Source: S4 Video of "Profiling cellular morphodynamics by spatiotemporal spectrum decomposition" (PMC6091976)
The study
The authors track the edge of single living Cos7 cells (monkey kidney, fibroblast-like) on fibronectin-coated glass, measure local protrusion and retraction speed in small edge sectors, and split these speed traces into frequencies and amplitudes to compare cells and parts of cells.

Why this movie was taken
It shows one unstimulated, spontaneously moving cell, to compare edge motion between parts of the same cell. Grey is fluorescence, most likely mCherry-LifeAct, which labels actin (the paper names it for its spontaneously migrating cells but not in this caption). The coloured boxes are computer-drawn edge windows, nominally about 3 µm wide: red means higher motility (2 µm/min or more), blue means lower (below 2 µm/min). Whether retraction counts as motility in this colouring is not stated. Single panel, widefield epifluorescence, 40x objective, one frame every 10 s for 30 min; printed clock 00:00 to 30:00 (min:s). Scale bar 20 µm.

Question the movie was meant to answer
How is higher and lower edge motility distributed around the cell, and does this change over time?

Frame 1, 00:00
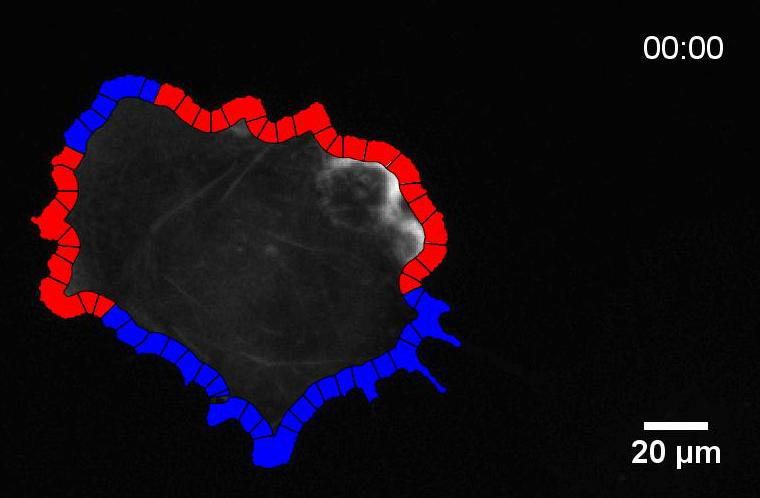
This is a single, broadly spread Cos7 cell whose outline is set by a contest between actin assembly and contraction. In fibroblast-like cells generally, Rac and Arp2/3 drive branched actin growth that pushes the membrane out as lamellipodia, while myosin II pulls on stress fibres anchored at fibronectin adhesions and draws the edge back. With no stimulus given, any differences around the edge must come from the cell's own signalling, adhesion and tension, and the experiment asks whether these make some sectors persistently livelier.

At the start the cell is already polarised in its actin. The probable LifeAct signal is concentrated in one lobe, strongest along its outer margin and curling around a darker centre, which suggests a ruffling protrusion, perhaps with a dorsal ruffle, though local thickness would also brighten it in widefield. An overlay-free view of the same cell (S1 Video) shows that a small actin-rimmed bump also sits on the adjoining margin, largely hidden here by the windows, and that the opposite side is a broad, convex, actin-poor sheet. Thin, straight bundles, probably stress fibres, line the concave arcs of the tapered end, which suggests edges under tension between adhesions.

Higher-motility windows form two runs, covering the actin-rich lobe with its adjoining margin and much of the actin-poor side, so bright actin alone does not predict motility. Lower-motility windows line the tapered end, where thin spikes could be retraction fibres or filopodia, and a short corner of the actin-poor side. The study groups neighbouring windows and time points by the frequencies in their edge speed [PMC9131244], so a class describes a stretch of edge over time, and one frame cannot show direction of movement.

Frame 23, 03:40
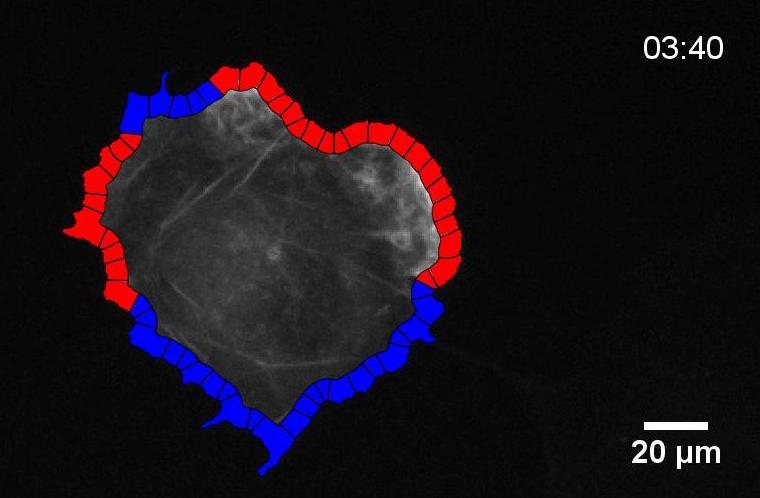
The cell has become frankly polarised, building actin at one end while the opposite side lets go. Next to the original lobe it enlarges the small actin-rimmed bump into a second protrusion: its actin patch grows within about a minute, then pushes out some 9 µm behind a bright rim. By 03:40 that rim has broken into curling strands, probably dorsal ruffles as the branched network is remodelled. The first lobe's actin fades by about 01:10, rebuilds at its edge by 03:00, and breaks up again as the lobe advances modestly, so assembly comes in bursts at separate sites.

The actin-poor opposite side barely moves at first, then draws in roughly 8–20 µm, mostly after 02:00, probably through myosin pulling as adhesions release. Its higher-motility windows suggest retraction counts as motility. However, the neighbouring lower-motility corner also withdraws, by about 5–10 µm, so a class describes a longer stretch of behaviour than the current speed. The tapered end stays nearly anchored, although spikes beside it shorten.

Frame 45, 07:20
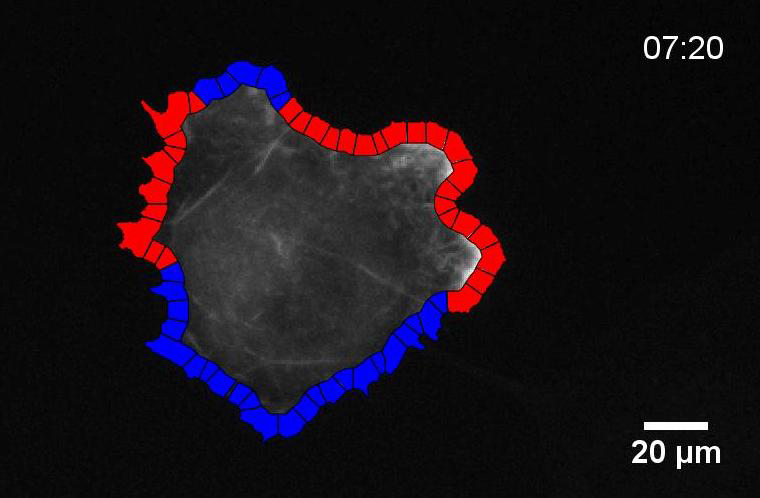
The cell now narrows its advance to two points and pulls in the opposite side, so front and rear are better separated. The first lobe splits: actin rebuilds at two tips, one of them gaining about 13 µm, while the margin between them lags, notching briefly at 04:40 and forming a lasting cleft by 06:10, so branched assembly is probably being sustained only locally. Behind this front sits an actin-rimmed circle about 5 µm across. It appears to lose its actin around 04:20–04:40, leaving a dark spot, then shows a clean rim again in nearly the same place from 05:00 to 05:50; smaller circles follow at 06:40. A round structure that outlasts its actin is more like a macropinosome than a folded ruffle.

The second protrusion stalls as its actin curls fade by about 05:30. The rear withdraws fairly steadily, roughly 10–20 µm and most in its middle, leaving straight actin bundles near the margin. This higher-motility side is retracting, which strengthens the case that retraction counts. The tapered end slips too, its spike shortening about 10 µm, mostly between 03:40 and 05:30.

The short lower-motility run shifts from the withdrawing corner onto the stalled lobe. This fits local behaviour, but its similar window count means the windows may simply have drifted.

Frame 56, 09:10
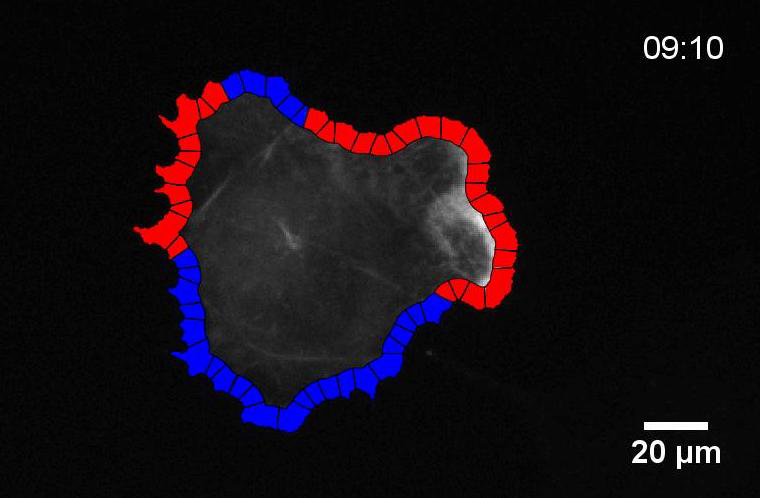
The cell merges its two leading tips into one broad front. The cleft between them fills by about 10 µm, mostly before 08:20, faster than either tip advances (about 4–5 µm each). Actin then forms a nearly continuous bright rim, so branched assembly has probably spread sideways into the gap. The burst is short: by 08:50 the upper tip dims, and by 09:10 a thick actin band lies behind the lower rim, probably ruffling or rearward flow. A ringed, dark-centred structure at 08:00–08:30 again suggests a macropinosome.

The rear follows by about 5–6 µm, carrying its oblique bundle forward. A central actin streak fades, then re-forms by 08:50, perhaps through contractile bundling.

The margin just beside the front stays fairly straight until 08:30, then pulls inward about 5 µm in 40 s, probably as adhesions give way. It remains mostly lower-motility despite exceeding 2 µm/min, so the classes probably reflect averages longer than this burst.

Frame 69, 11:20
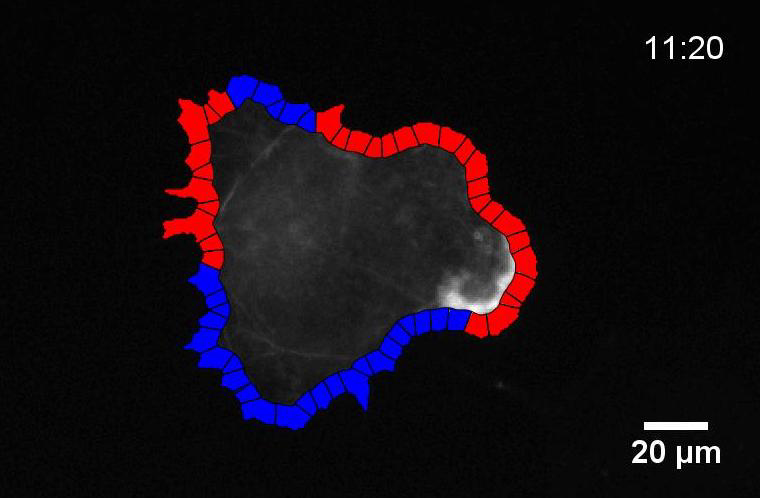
The cell turns its front: branched actin growth is now focused on the lower tip while the upper lobe falls quiet. The upper actin curls break into fragments by 09:50, and that lobe stalls or draws back about 2–4 µm. The lower tip gains about 6 µm ahead and its actin-rich flank bulges some 8–9 µm sideways, reversing the recent inward pull. Actin builds at this corner from about 10:20, just as the flank makes its fastest outward step, and by 11:20 curls around a darker centre, probably a ruffle. The windows hide the outermost margin, so the actin at the very edge cannot be judged.

The rear keeps following, withdrawing mostly about 4–8 µm with its oblique bundle, around 2 µm/min and slower than at first. Its trailing spikes, probably retraction fibres, slip forward too, suggesting gradual adhesion release. The tapered end stays put. The central actin streak disperses by 10:40 while the rear goes on retracting, so it is probably not needed for retraction.

Lower-motility windows now reach this bulging flank, even though it averages over 3 µm/min, so class does not track current speed there.

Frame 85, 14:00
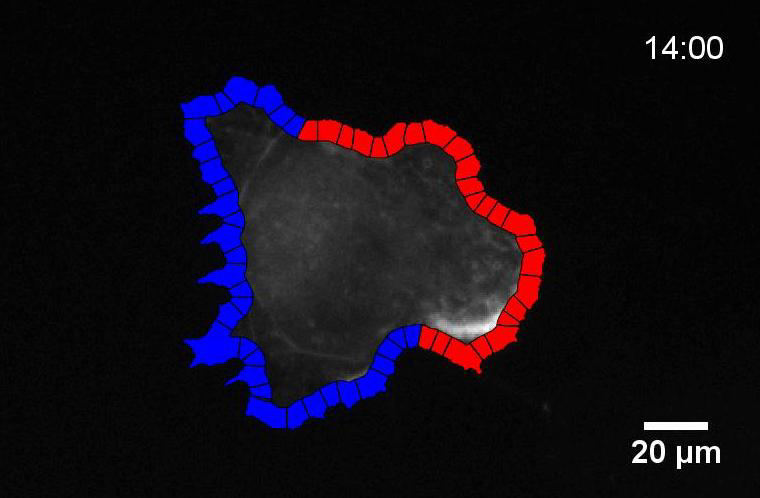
The cell rebuilds its front in another burst, aimed sideways, while its rear comes nearly to rest. The ruffle at the lower tip dims by 11:50 and breaks into curls by 12:10, and the tip's outer flank stalls. An actin rim returns by 13:10 and concentrates on this flank by 14:00, as it pushes out about 8–11 µm in two steps, one around 13:00–13:20 and another after 13:40. The forward face gains only 2–3 µm, so branched assembly has probably shifted around the tip. A smaller actin rim appears beside a lower-side spike as that margin bulges and the spike disappears.

The rear retracts about 4–8 µm between two nearly fixed corners, at roughly 2 µm/min until 13:20 and under 1 µm/min afterwards. Its concave arc deepens and it leaves spikes that are probably retraction fibres: contraction seems to outpace adhesion release at the corners, which may then resist further withdrawal.

The remaining higher-motility rear becomes lower-motility all at once at 11:40, when its retraction has already fallen to about half its early pace, so this switch agrees with retraction counting as motility. The match is loose, because the rear is still moving near the threshold and the quiet upper lobe stays higher-motility. This fits classes that are assigned to whole stretches of edge over time.

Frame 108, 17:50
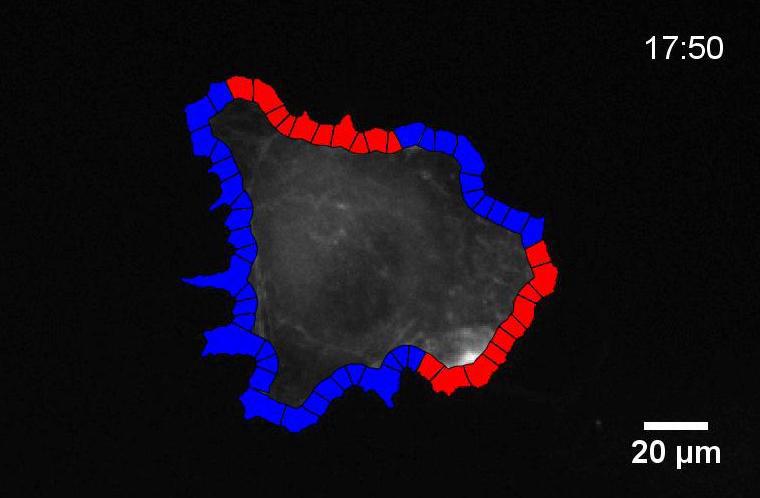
The cell repeats its protrusion cycle at the lower front, while the rear stays almost at a halt. The actin rim loosens into curls and rings by 15:20, probably ruffles with a few macropinosomes. By 16:00 most of this actin has dimmed, leaving a bright patch beside the notch. Actin rebuilds from there by 17:00, and the corner, stalled until about 16:00, then advances roughly 8 µm, consistent with renewed branched assembly. The forward face gains only about 4 µm. A small actin patch also brightens on the upper margin around 15:20 but fades without lasting advance, so assembly alone does not ensure protrusion.

The neighbouring lower margin draws in about 5 µm, leaving a spike that is probably a retraction fibre. The rear moves only 2–4 µm, below 2 µm/min; straight bundles become clearer along its lower part by 16:00. These are probably stress fibres, with firmly held corners now resisting contraction.

At 16:40 the quiet upper lobe becomes lower-motility in a single step, matching its stillness. At the same moment the higher-motility run extends onto the nearly stationary upper rear corner, left from the second protrusion, where the class flickers on and off. Class still does not follow net displacement there; window re-registration or small back-and-forth movements could contribute.

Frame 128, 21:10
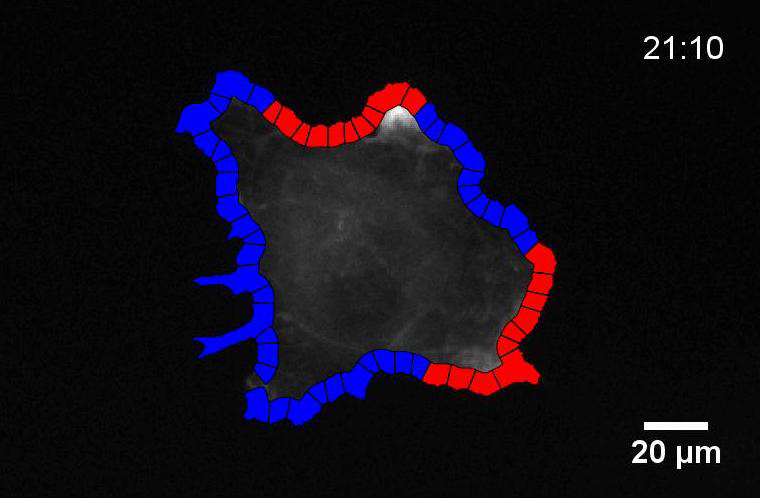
The cell opens a new front on the once-quiet upper margin, beside the upper lobe, as actin wanes at the lower front. A small actin patch bulges out about 4 µm by 18:20 but stalls. Actin rebuilds there as curls from 19:30, and after 20:00 the edge pushes out about 8–9 µm in 70 s behind a dense actin wedge, probably branched assembly that finally sustains itself.

The lower front breaks into rings, perhaps macropinosomes, gains about 4 µm by 19:00 and loses part of it by 19:30. From about 18:50 its corner sends out a thin spike, probably a filopodium or retraction fibre, which later broadens. Its actin fades even relative to the cell body (image brightness appears to rescale), so the fronts may compete for shared regulators.

The lower rear draws in about 5 µm, thinning one corner to a probable retraction fibre.

The new protrusion arises at the end of a higher-motility run, and its tip alternates between the two classes while it grows. The class boundary is therefore not tightly registered to the moving edge, and these windows cannot tell whether motility there was assigned in advance of the bulge.

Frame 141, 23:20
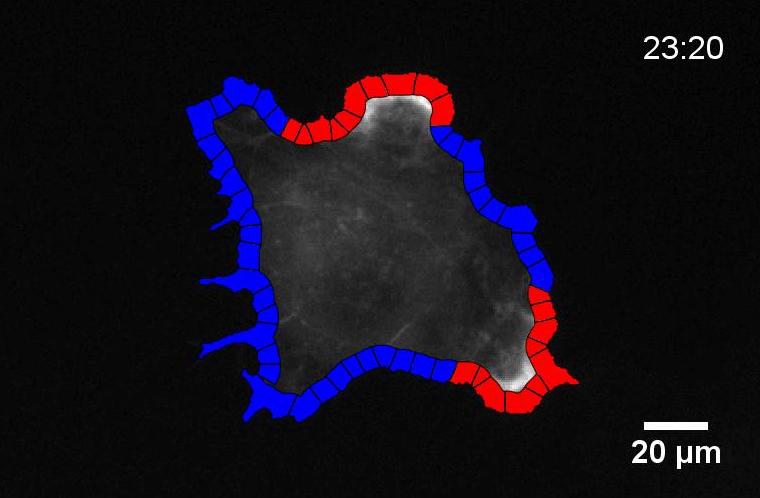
The cell now runs two fronts at once, which weakens my earlier suggestion that they compete for shared regulators. The upper front advances about 6–7 µm by 22:40. Its actin wedge opens into curls around a darker centre, probably a ruffle. The front then slips back about 3 µm, but broadens into a flat, thin-rimmed lobe almost twice its earlier width, so branched assembly has probably spread sideways.

The lower front restarts on its outer flank at 21:40, beside small rings that could be macropinosomes. Actin then concentrates toward the corner, filling the notch there. After 22:40 the margin below pushes out about 5 µm in 40 s behind dense actin, while the adjacent spike ends up roughly 13 µm longer.

The rear barely moves, suggesting adhesions hold against contraction; the lower margin draws in a few micrometres and loses a short spike.

Higher-motility windows now cover both fronts. For a single frame at 21:30 they jump onto the still upper rear corner and off the growing tip of the upper front, then return by 21:40, so some class changes probably reflect window re-registration.

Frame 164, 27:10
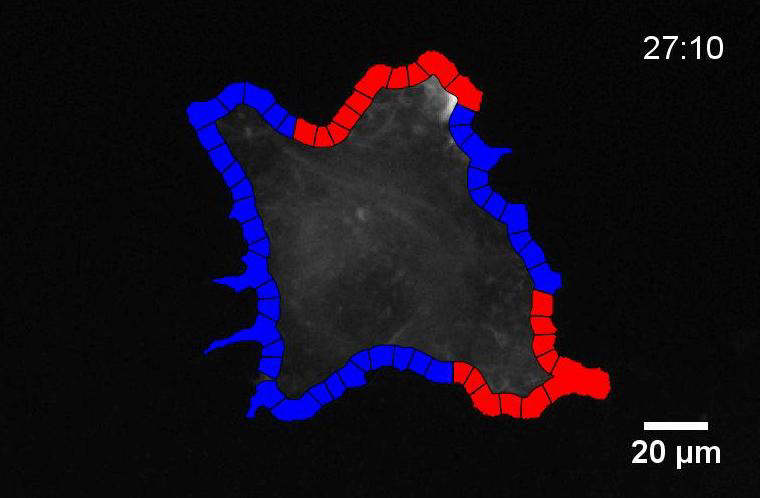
The cell keeps both fronts but relocates actin assembly within the upper one, turning it from side to side. The upper front advances about 6 µm by 24:00, then its tip stalls. Actin gathers on the flank toward the upper rear corner, which bulges by 24:40 but slips back once this actin spreads and fades. From 26:30 actin condenses on the opposite flank, which pushes out about 6 µm in 40 s, consistent with a fresh burst of branched assembly.

The lower front loses most of its actin by 24:40 and briefly regains a thin rim, while its lower margin broadens by about 3–6 µm. Behind it an actin ring closes by 25:20 around a dark centre, about 6 µm across. The actin disperses by 25:40 but the dark spot remains; a rim returns at 26:20, then shrinks to a small, tailed spot by 27:10. This is probably a macropinosome: in other cells these leave ruffles in an actin coat and then shed it [PMC8590015]. Smaller rings in the upper front at 25:40–26:30 may be the same. The corner spike lengthens about 10 µm, mostly by 24:50, then becomes broad and blunt. This outward growth argues against my earlier retraction-fibre option and favours a filopodium-like process that widened.

The rear creeps in only 2–3 µm and loses one spike. Higher-motility windows stay on both fronts, even through pauses, suggesting the class captures repeated protrusion rather than instantaneous speed.

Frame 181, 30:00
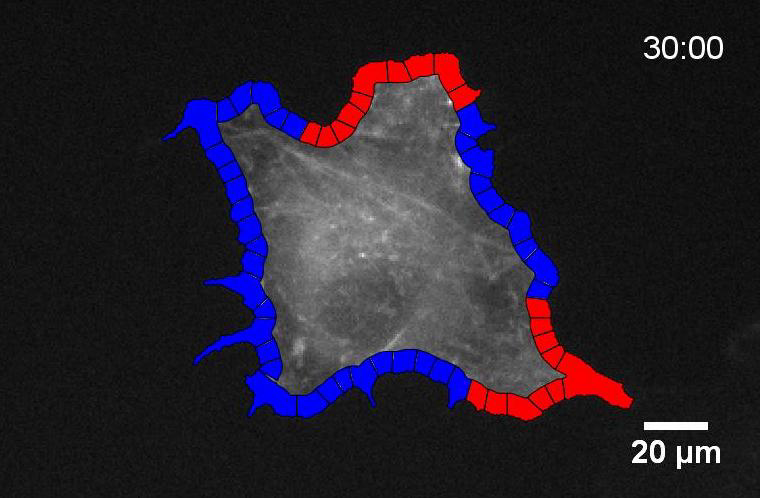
The cell ends this run with its actin burst spent, keeping both fronts while protrusion flickers between their edges. The dense wedge on the upper front spreads by 27:40, thins to a marginal rim by 28:10 and fades, as that flank slips back about 3 µm before largely recovering. The opposite shoulder bulges about 4 µm around 27:30, falls back, and bulges again by roughly 5 µm after 29:40, without a matching rise in actin, so this could be thin protrusion or uncertain edge detection. Long oblique bundles, probably stress fibres, look clearer mainly because image contrast rescales.

The lower front's margin briefly pushes out a point by 28:40, then loses it. Its blunt process lengthens about 7–8 µm and tapers. New spikes appear on the lower margin and upper rear corner without matching withdrawal, favouring filopodium-like growth, although edge detection may contribute. The rear barely moves.

Higher-motility windows stay on both fronts, although over one-minute steps, leaving out narrow spikes, their edges now move no faster than the rest, about 1 µm/min. Over 30 min motility is therefore unevenly distributed and relocates, with classes outlasting individual actin bursts, consistent with sustained local signalling or adhesion differences that this movie cannot identify.

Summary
This unstimulated Cos7 cell moves by setting local actin-driven protrusion against contraction and adhesion. Bursts of the probable LifeAct signal, presumably branched actin, often accompany edge advance, then break into curls and rings as the edge stalls or slips back.

By 03:40 the cell is polarised, protruding at its actin-rich side as the opposite side withdraws. Two leading tips merge into a broad front by 09:10; actin then shifts to the lower tip and turns sideways by 14:00. The rear, probably pulled by myosin as adhesions release, draws in roughly 50 µm along its middle by 14:00, slowing from about 4–5 to under 1 µm/min, but only several micrometres afterwards. Retraction outweighs protrusion at first, so spread area falls by about a fifth by 14:00, then partly recovers, mostly after 20:00.

The cell then exchanges directed movement for separate protrusions. A new front grows strongly on the upper margin after 20:00, and both fronts carry dense actin at 23:20. Bursts continue within each, but by 30:00 their rims have faded, while the lower corner has extended a long process. Fluorescence cannot be compared directly over time because contrast rescales.

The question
Edge motility is uneven and relocates. Higher-motility windows cover roughly half the outline at 00:00 and 09:10, in two runs: the front with its adjoining margin, and part of the withdrawing rear. The rear switches class at 11:40 and the quiet upper lobe at 16:40, each all at once. By 14:00 only the front and upper margin remain. At 23:20 and 30:00 higher-motility windows form two patches over the separate fronts, about a third of the outline.

The classes do correspond to edge speed, but loosely. Over one-minute steps, about 40% of higher-motility edge and 20% of lower-motility edge exceeds 2 µm/min; the difference is strongest before 10:00 and absent at the end. Retraction very probably counts: in the first 10 min higher-motility edge retracts as often as it protrudes, and the higher-motility rear only withdraws. Mismatches are expected, because the method merges neighbouring windows and time points with similar speed frequencies [PMC9131244], and windows can re-register (for one frame at 21:30).

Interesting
First, the rear nearly stops after 13:20 while protrusion continues. Stronger corner adhesion or lower contractility could uncouple front from rear. The uncoupling is clear; its cause is uncertain. Paxillin and myosin light-chain imaging with traction force microscopy, then acute ROCK inhibition, could separate these.

Second, spent actin bursts repeatedly leave dark-centred rings. One in the lower front closes by 25:20, loses its actin while a dark spot persists, regains a rim at 26:20 and shrinks; another near 04:00–05:50 behaves similarly. These are probably macropinosomes, which elsewhere shed an actin coat after leaving ruffles [PMC8590015], linking protrusion collapse to fluid uptake. The smaller rings could still be folding ruffles. Fluorescent dextran uptake and three-dimensional membrane imaging would tell.

Third, the lower corner's spike appears near 18:50 and its tip advances about 27 µm from 21:20 to 30:00, outlasting the actin bursts beside it. It could be a filopodium-like process that widened and perhaps stabilises an axis. Outward growth is fairly certain; its identity is not, because windows hide its interior. Overlay-free imaging of fascin, myosin X, adhesions and microtubules, with local laser severing, could test its structure and role.

